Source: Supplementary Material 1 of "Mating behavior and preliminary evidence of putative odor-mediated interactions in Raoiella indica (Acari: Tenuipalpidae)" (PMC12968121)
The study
The authors watch how males and females of the plant-feeding mite Raoiella indica behave when put together, and test in separate choice assays whether males respond to odours or substrate traces from females of different reproductive status.

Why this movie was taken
The file has no descriptive caption; it most likely accompanies the direct observations of pairs, but this is not stated. In those trials a virgin female, one day after ecdysis, was placed on a 2 x 2 cm piece of coconut leaflet (lower surface, green background), a virgin male about one day old was added, and the pair was watched under a stereomicroscope for up to four hours at about 27 °C. Single panel, colour, no fluorescent marker. The two red bodies are the mites; no label says which is male or female. No clock or scale bar is visible in the two frames checked; playback speed, and whether the film is continuous or joined from clips, are not given.

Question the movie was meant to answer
What do the two mites do in relation to each other, how are their bodies placed, and does each one move or stay still over time?

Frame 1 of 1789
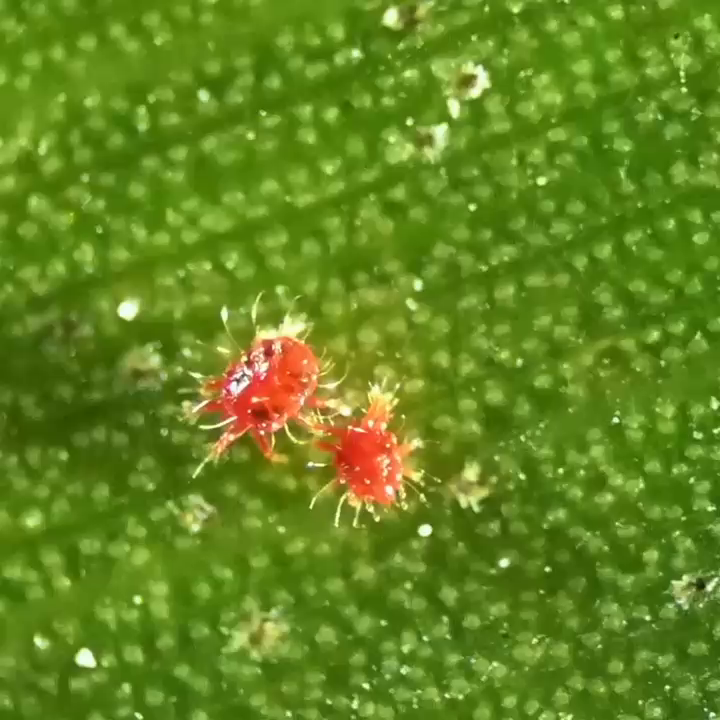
Two adult red palm mites (*Raoiella indica*) stand side by side, close enough for the legs on their facing sides to meet or nearly meet, although a single frame cannot show whether this is courtship or a chance encounter. The larger, rounder mite has dark patches on its back and is probably the female. The smaller, narrower one is probably the male, since males of this species are known to be smaller, with a tapered rear. Neither mite is mounted on the other, and their bodies are not joined end to end.

Long dorsal setae fringe both bodies, some with bright tips that may be the droplets known in this genus. The coconut leaflet's lower surface is their normal feeding site, where the species is known to insert its stylets through stomata; feeding cannot be judged here.

Reproduction in this species is haplodiploid: unmated females can produce sons, but daughters require sperm. A male therefore gains by finding a receptive female, and in related mites males use female odours or substrate traces and often guard females before their final moult. If this is one of the virgin adult pairs, the film tests what follows contact: approach, mounting, waiting or separation, and which partner moves.

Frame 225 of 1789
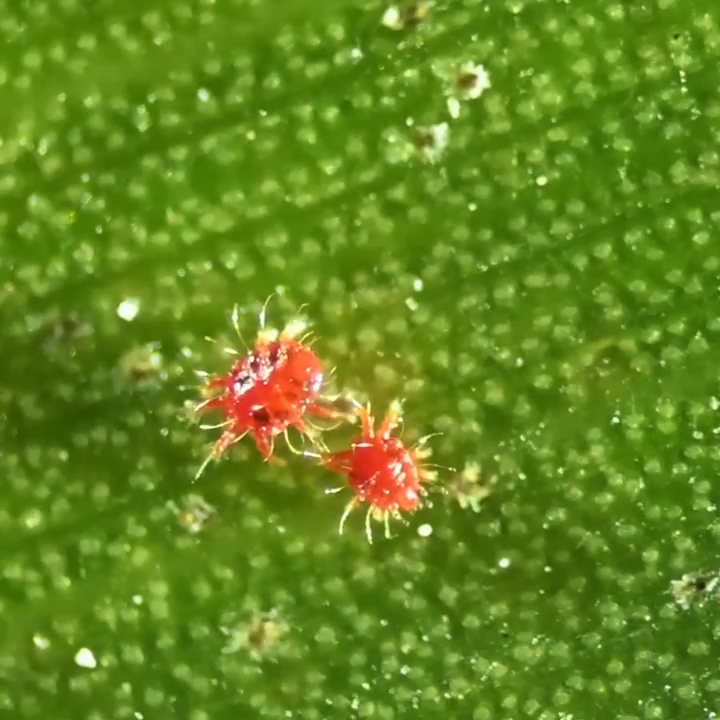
The smaller mite, probably the male, is actively moving its legs and shifting its body beside a partner that stays in place. His four forward legs are grouped two on each side of his front end. One side's pair, held close together at first, parts and changes position repeatedly, while the other pair reaches toward the larger mite. His body holds its ground, steps slightly away from her about two-thirds of the way through, then comes partly back. The leaf stays fixed, so these movements are his own. His narrow end points away, so he faces her.

The larger mite, probably the female, rocks only slightly over legs that stay planted on her far side, while a near-side leg reaches toward him. Four of her legs cluster at the end away from him, so that end is probably her front, and he stands beside her hind legs. Legs again meet or overlap by the end, although true touch cannot be confirmed from above.

In mites generally, front-leg tips carry touch and chemical receptors, so the male may be sampling the female or the leaf around her. Her reaching leg could be fending him off or simply adjusting her stance. There is no mounting, and staying put is not evidence of receptivity.

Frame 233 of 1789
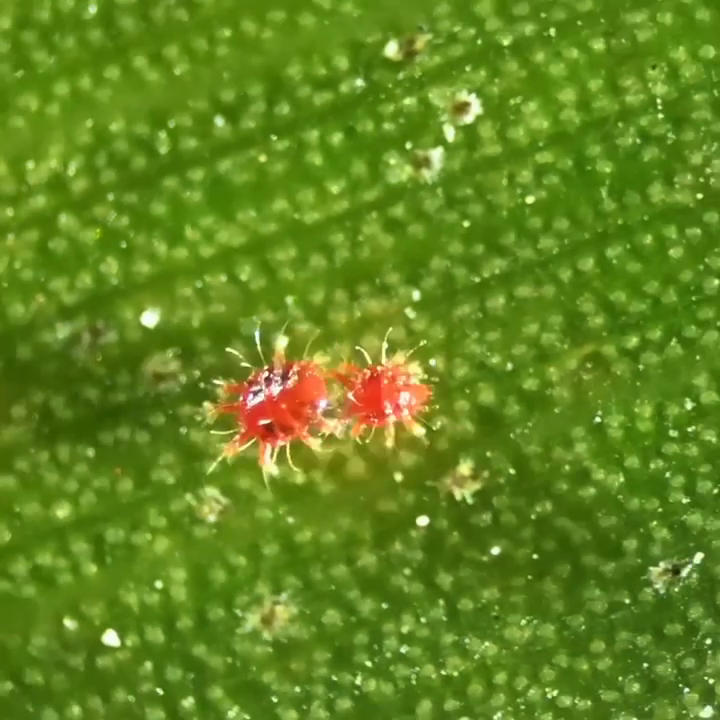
The smaller mite, probably the male, now stands close to the larger one's rear quarter, roughly one of his body lengths from where he was. He had stood abeam of her, almost at right angles to her long axis; he is now only about 30 degrees off the line behind her, and the gap between their bodies is narrower. His narrow end points away, so he probably faces her, with front legs extended into the space between them. The probable female keeps her place and orientation on the leaf, and her near-side legs still lie in the gap, where they meet or overlap his.

The framing and magnification change abruptly at the moment he relocates, so this is probably a join between clips. His path, speed and any contact along the way are therefore unseen.

His return to close range, nearer her rear, fits continued interest in her better than a chance encounter. He may be seeking a position for mating, guided by touch or cuticular chemicals, but exploring or feeding nearby remains possible. He is beside her, not on her or beneath her, and copulation is not visible.

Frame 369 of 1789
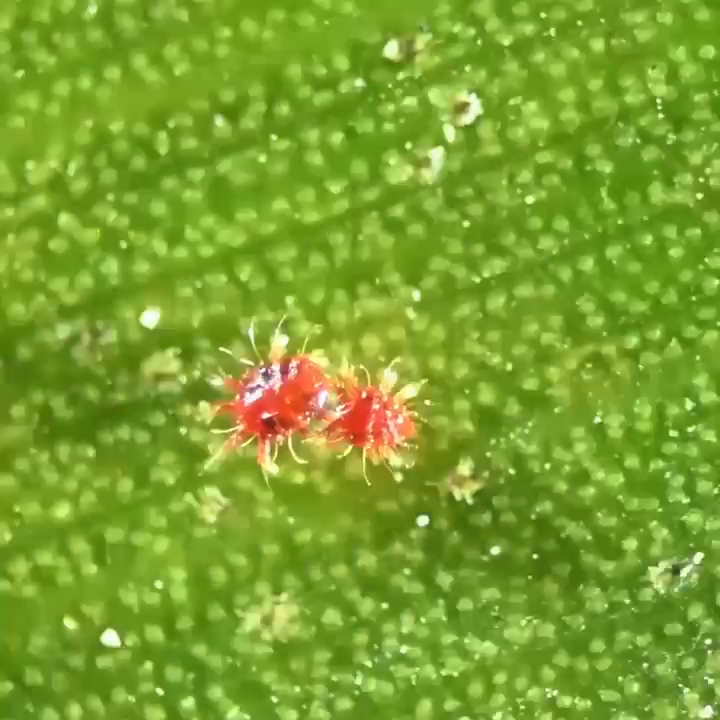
The smaller mite, probably the male, holds his station against the larger mite, then moves in closer. At first he stays roughly in place with his front legs stretched toward her, and the gap between them opens and narrows slightly. In the later part he shifts about a third of a body length along her margin, angles his body and presses in until his front end and legs overlap her edge. His tapered rear now clearly points away from her, supporting the earlier reading that he faces her.

The probable female keeps her position and orientation, so he alone closes the gap. She may be feeding or resting; her stillness does not show that she accepts him.

His slow, close adjustment fits contact-guided exploration, perhaps using chemoreceptors on the front legs or mouthparts to read her cuticle, or a search for a mounting position. Touch is likely but not resolved from above. He has not climbed onto her or slid beneath her, and no genital contact is visible.

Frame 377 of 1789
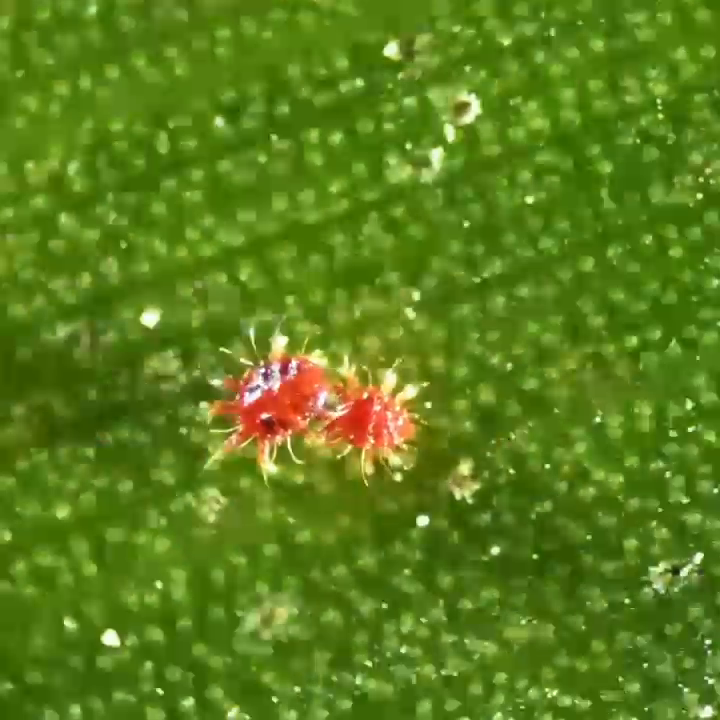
The pair holds its close contact posture. The smaller mite, probably the male, keeps his front end and legs overlapping the larger mite's margin, with his tapered rear pointing away. The probable female keeps the same stance and orientation. Neither body moves measurably against fixed marks on the leaf, and any differences in his front legs are too slight to count as a movement. The leaf darkens abruptly, but this is a change in lighting or exposure, not a response of the leaf or the mites.

Over so short a stretch, this shows only that he did not withdraw straight after pressing in and that she did not push him off or walk away. He may be pausing to sample her cuticle by touch or contact chemicals, or simply resting against her. There is still no mounting and no visible joining of their rear ends.

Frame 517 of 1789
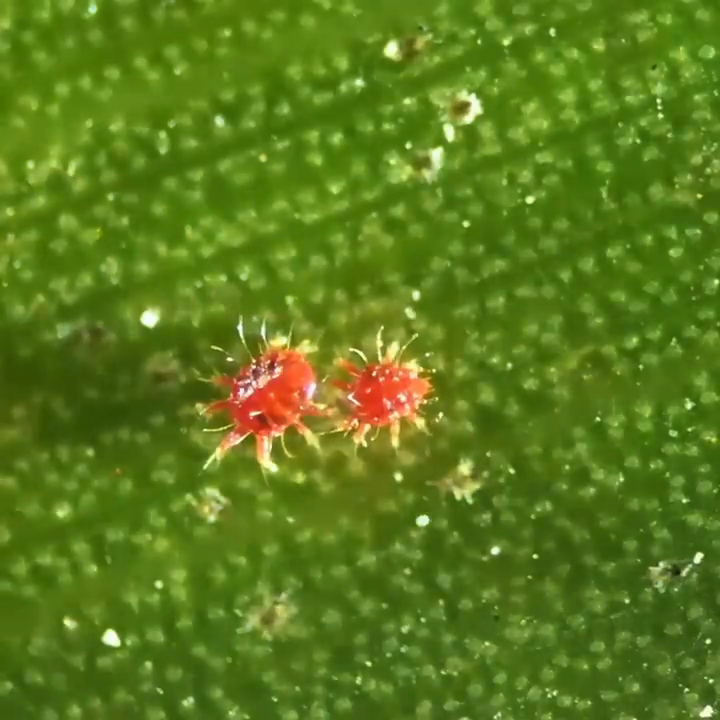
The smaller mite, probably the male, ends the close contact without mounting. He first keeps his front end against the larger mite's margin and shifts sideways along it, back toward her rear quarter, swinging his body more squarely toward her. He holds that station for a while, then in the last part of the interval backs off quickly, opening a clear strip of leaf between the bodies. His tapered rear still points away, so he probably remains facing her, within leg's reach.

The probable female stays at her site with her far-side legs planted, but she stirs before he leaves. Her near side leans away and her near-side legs begin to swing out into the gap, and only then does his main withdrawal start. She may therefore have prompted the separation, as her earlier reaching leg hinted, though a push is not resolved and the sequence alone does not prove cause.

A long contact followed by a short retreat fits repeated sampling of her cuticle or a failed attempt to find a mating position. No joining of the rear ends is visible, so nothing here indicates sperm transfer.

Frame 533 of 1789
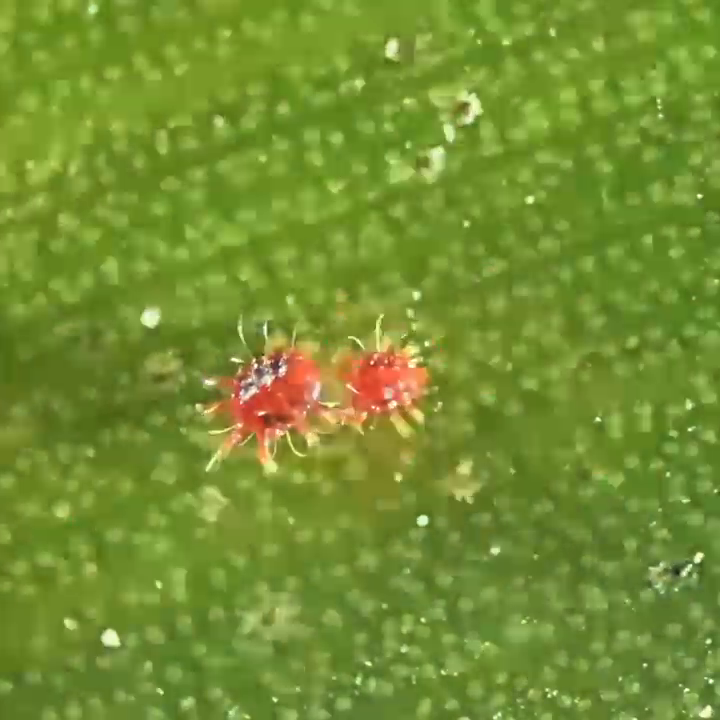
The retreat has not become a departure: the smaller mite, probably the male, stays within leg's reach of the larger one instead of walking off. He makes at most a small adjustment, shifting late in the interval by a fraction of his body length along her flank. The probable female keeps her footing, and her near-side legs again meet or overlap his across the narrow gap, although touch is not resolved.

This slightly weakens the idea that she drove him off, since neither mite moves to widen the separation. He may be continuing to sample her by touch or contact chemicals, or only pausing; such a short stay cannot separate guarding from rest. There is no mounting or joining of the rear ends. The scene dims and then brightens sharply, with fine detail blurred, so slight differences in legs and setae near the end should not be read as behaviour.

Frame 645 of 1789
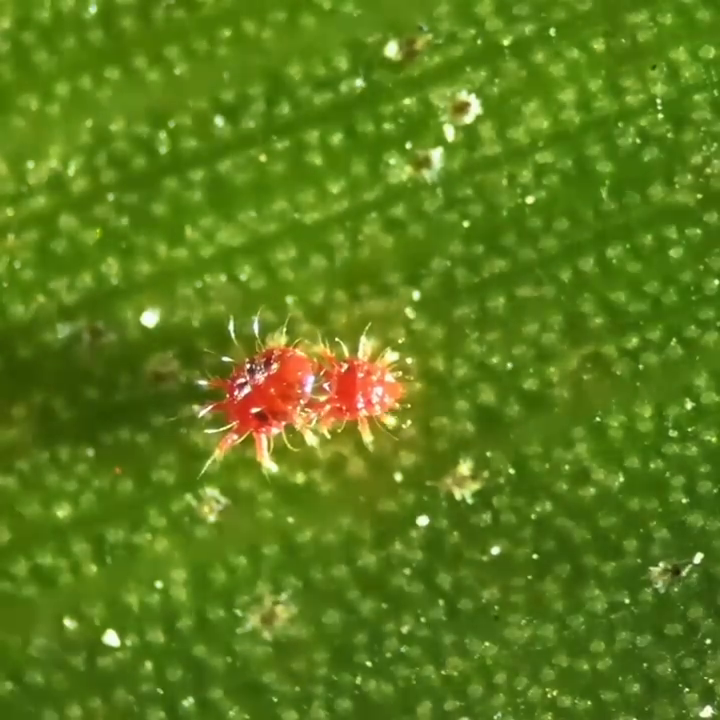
The smaller mite, probably the male, returns to close contact, so his earlier retreat was a pause in the encounter. He first narrows the gap and edges a short way along the larger mite's flank. After holding there, he shifts back along her margin and closes in again. By the end the two bodies almost meet, with his front legs spread on either side of the remaining gap and overlapping her edge, and his rear still pointing away.

The probable female keeps her footing and orientation throughout, neither turning toward him nor walking off. This further weakens the idea that she drove him away, although tolerance is not the same as receptivity.

His approach, retreat and renewed approach, with a change of place along her side, fit repeated sampling of her cuticle through front-leg chemoreceptors, or a search for a way to mount. Neither the sensory cue nor the motive can be seen here. He has not climbed onto or under her, and their rear ends are not joined.

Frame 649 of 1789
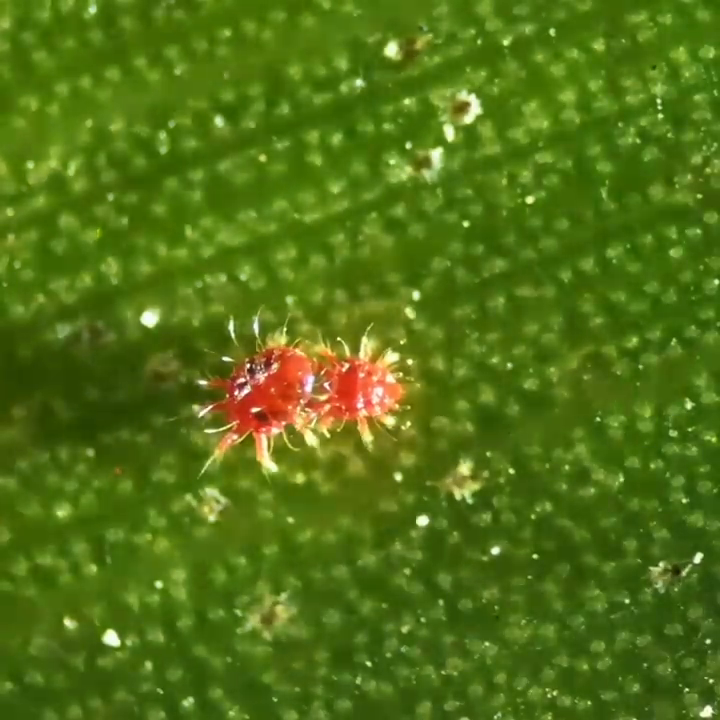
The pair does not visibly change over these few frames. The smaller mite, probably the male, stays in the close position he has just regained, with his front legs spread on either side of the narrow gap and overlapping the larger mite's margin. The probable female keeps the same stance, and neither mite shifts against fixed marks on the leaf. The leaf background dims slightly, which is a lighting or exposure change rather than a response.

This shows only that his renewed approach was not followed at once by another retreat, and that she neither pushed him off nor walked away. He may be pausing to sample her cuticle by touch or contact chemicals, or simply resting, but the interval is too short to tell these apart or to count as guarding. He has not mounted her, and their rear ends are not joined.

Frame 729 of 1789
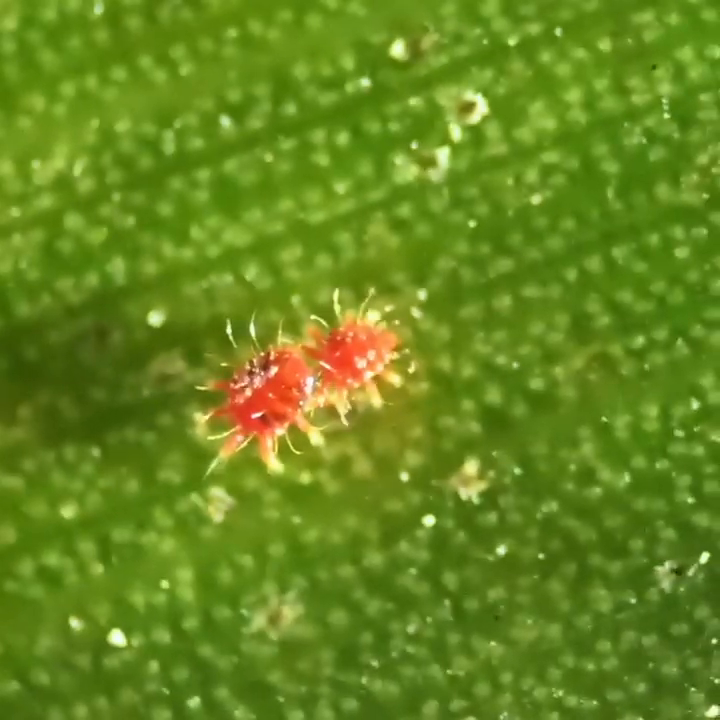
The smaller mite, probably the male, works his way round from the larger mite's rear quarter toward her rear end instead of settling. He first eases back slightly, then sidesteps about half a body length along her margin in small, gradual moves, away from the end that carries her cluster of front legs. This brings him to within about 15 degrees of the line behind her. After a brief hold he edges inward, so his front end again overlaps her edge. He swings his body as he goes, keeping his tapered rear pointed away and so probably still facing her. Legs from both mites meet or overlap in the space he has left.

The probable female keeps her position and orientation. A far-side leg may shift slightly, but she neither turns nor walks off.

Moving sideways while staying within leg's reach suggests that contact with her guides his path, perhaps through touch or cuticular chemicals sensed by his front legs. The direction fits a search for her rear, where her genital opening lies underneath, better than simple rest, though feeding or exploring beside her is not excluded. There is still no mounting or visible genital contact.

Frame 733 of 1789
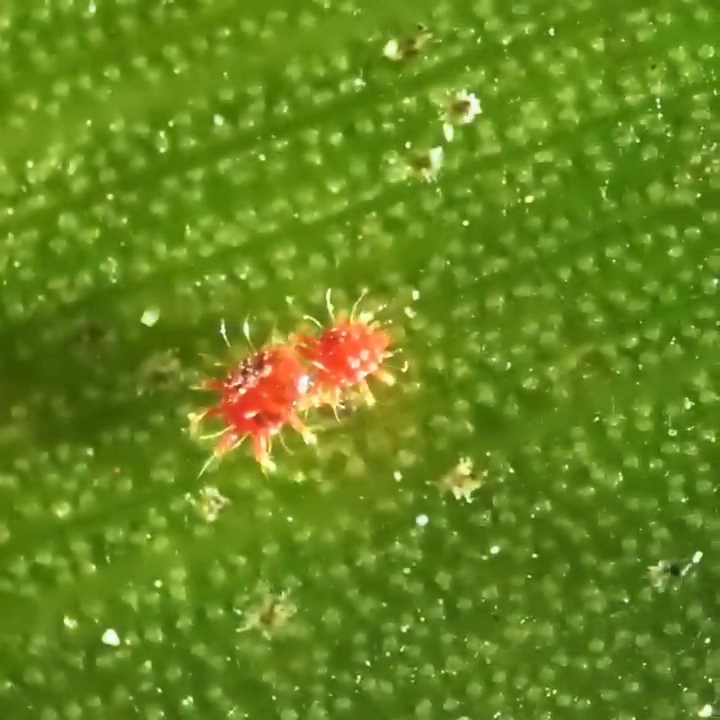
The pair holds its contact posture without visible change. The whole field, leaf marks and both mites together, shifts slightly and comes into sharper focus, so this is not walking. The smaller mite, probably the male, stays at the rear corner of the larger mite that he reached by sidestepping. His front end still overlaps her margin and his tapered rear points away. The probable female keeps the same stance, with her far-side legs planted. Any difference in his front legs is too small to separate from the change in focus.

This brief hold shows only that his last inward move was not immediately followed by another step or retreat, and that she did not visibly respond to it. He may be pausing to sample her cuticle by touch or contact chemicals, but resting is equally possible. He has not mounted her, and their rear ends are not joined.

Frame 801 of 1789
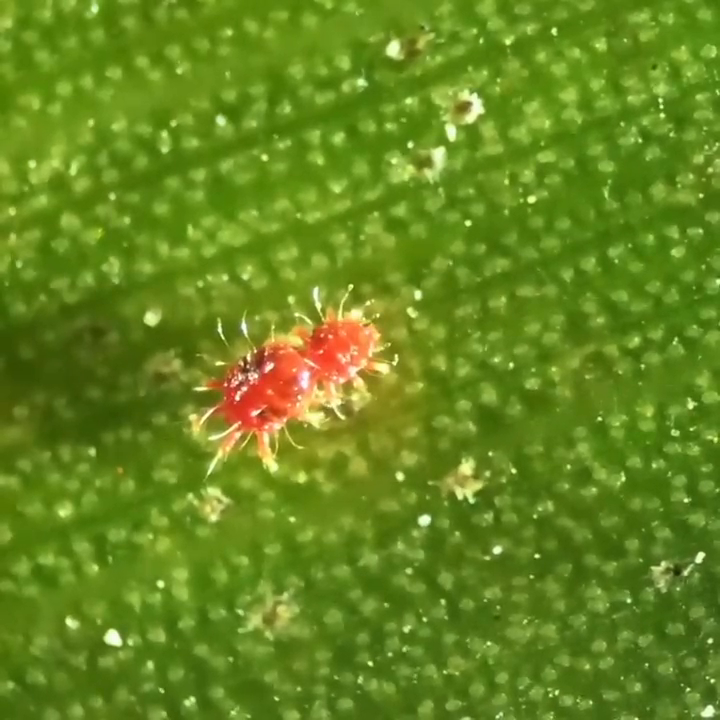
The smaller mite, probably the male, slowly tightens the contact at the rear of the larger one. He creeps toward her by roughly an eighth of his body length until almost no leaf shows between the two bodies, and ends nearly in line behind her, facing her rear margin. The advance is gradual, with only a slight further shift toward her midline, and his tapered rear still points away.

The probable female keeps her site and far-side footing, but she is not motionless. Early on, her lowest near-side leg, at first stretched out over open leaf, changes position and ends up drawn in toward the crowded space beside him. Her body may also rock slightly. She could be making room, bracing against him or merely adjusting her stance, since no push or recoil follows.

His persistence at her rear fits preparation to push in beneath her, the direction from which males of related spider mites are known to approach for mating, or continued cuticle sampling; neither can be confirmed from above. His front end overlaps her rear margin, his tapered end stays free behind, and no genital contact is visible.

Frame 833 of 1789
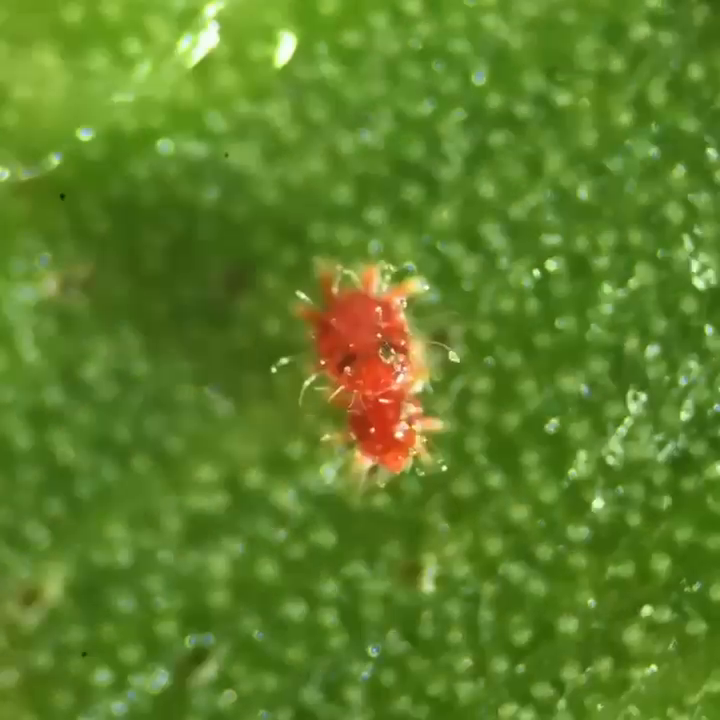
The smaller mite, probably the male, is again in line behind the larger one, now with his near end apparently under her rear margin, the placement closest so far to a mating position. Before the scene changed he had held at the rear he reached by walking round her, without measurable movement while she kept her stance; the softening and recovery of detail was only focus. The leaf marks, lighting and pair orientation then change together, so this is almost certainly a clip join, and it may not be the same pair.

Several of the probable female's legs extend from the end away from him, showing that he lies at her rear. Her rear setae and body margin overlie his near end, so he is probably partly beneath her, facing forward, with his narrow, smooth tip trailing behind.

In related spider mites, males slide under the female from behind and curl the rear upward to mate. This arrangement could be that preliminary step, or guarding or simple contact. No upward curl or genital joining is visible, so insemination cannot be inferred.

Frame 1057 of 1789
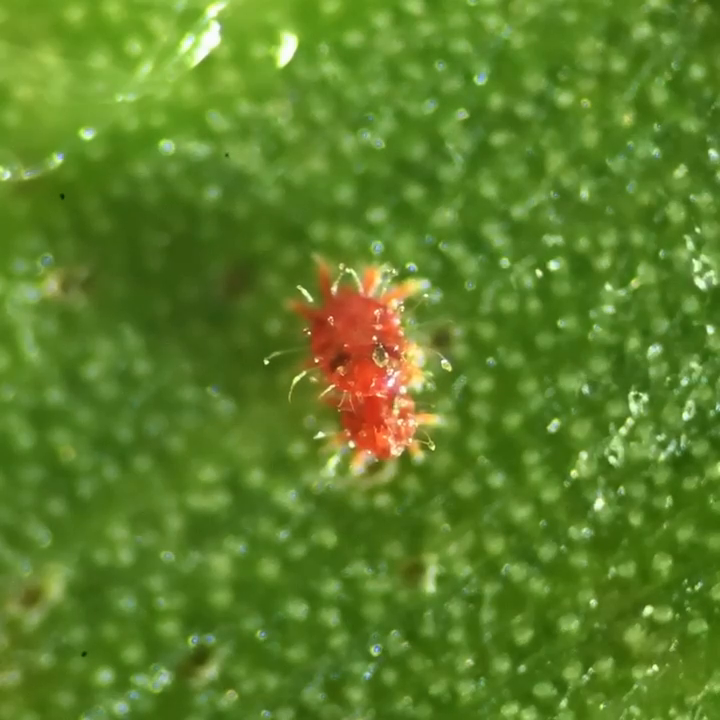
The smaller mite, probably the male, curls his rear end upward and forward over his own back, which makes a mating attempt the best reading so far. His smooth, narrow tip, at first stretched out behind, lifts and folds over in the first half of the interval, shortening his visible body by about a sixth. The short setae at the tip, which pointed backward, now stand up and point toward her, and he holds this posture. His side and rear legs stay nearly in place while the tip folds, so bending explains the change better than walking forward.

The probable female shifts and turns only slightly, keeping her legs spread and neither leaving nor dislodging him.

In two-spotted spider mites, touching the female with the front legs while bending the rear body is scored as a mating attempt (PMC11255374). The flexion serves to bring the aedeagus, at the male's rear tip, to the female's genital opening from below. Here the lifted tip is still in plain view, well behind her rear margin, so this looks like an attempt or preparation and coupling has not been reached. The sustained posture makes guarding or chance contact less likely.

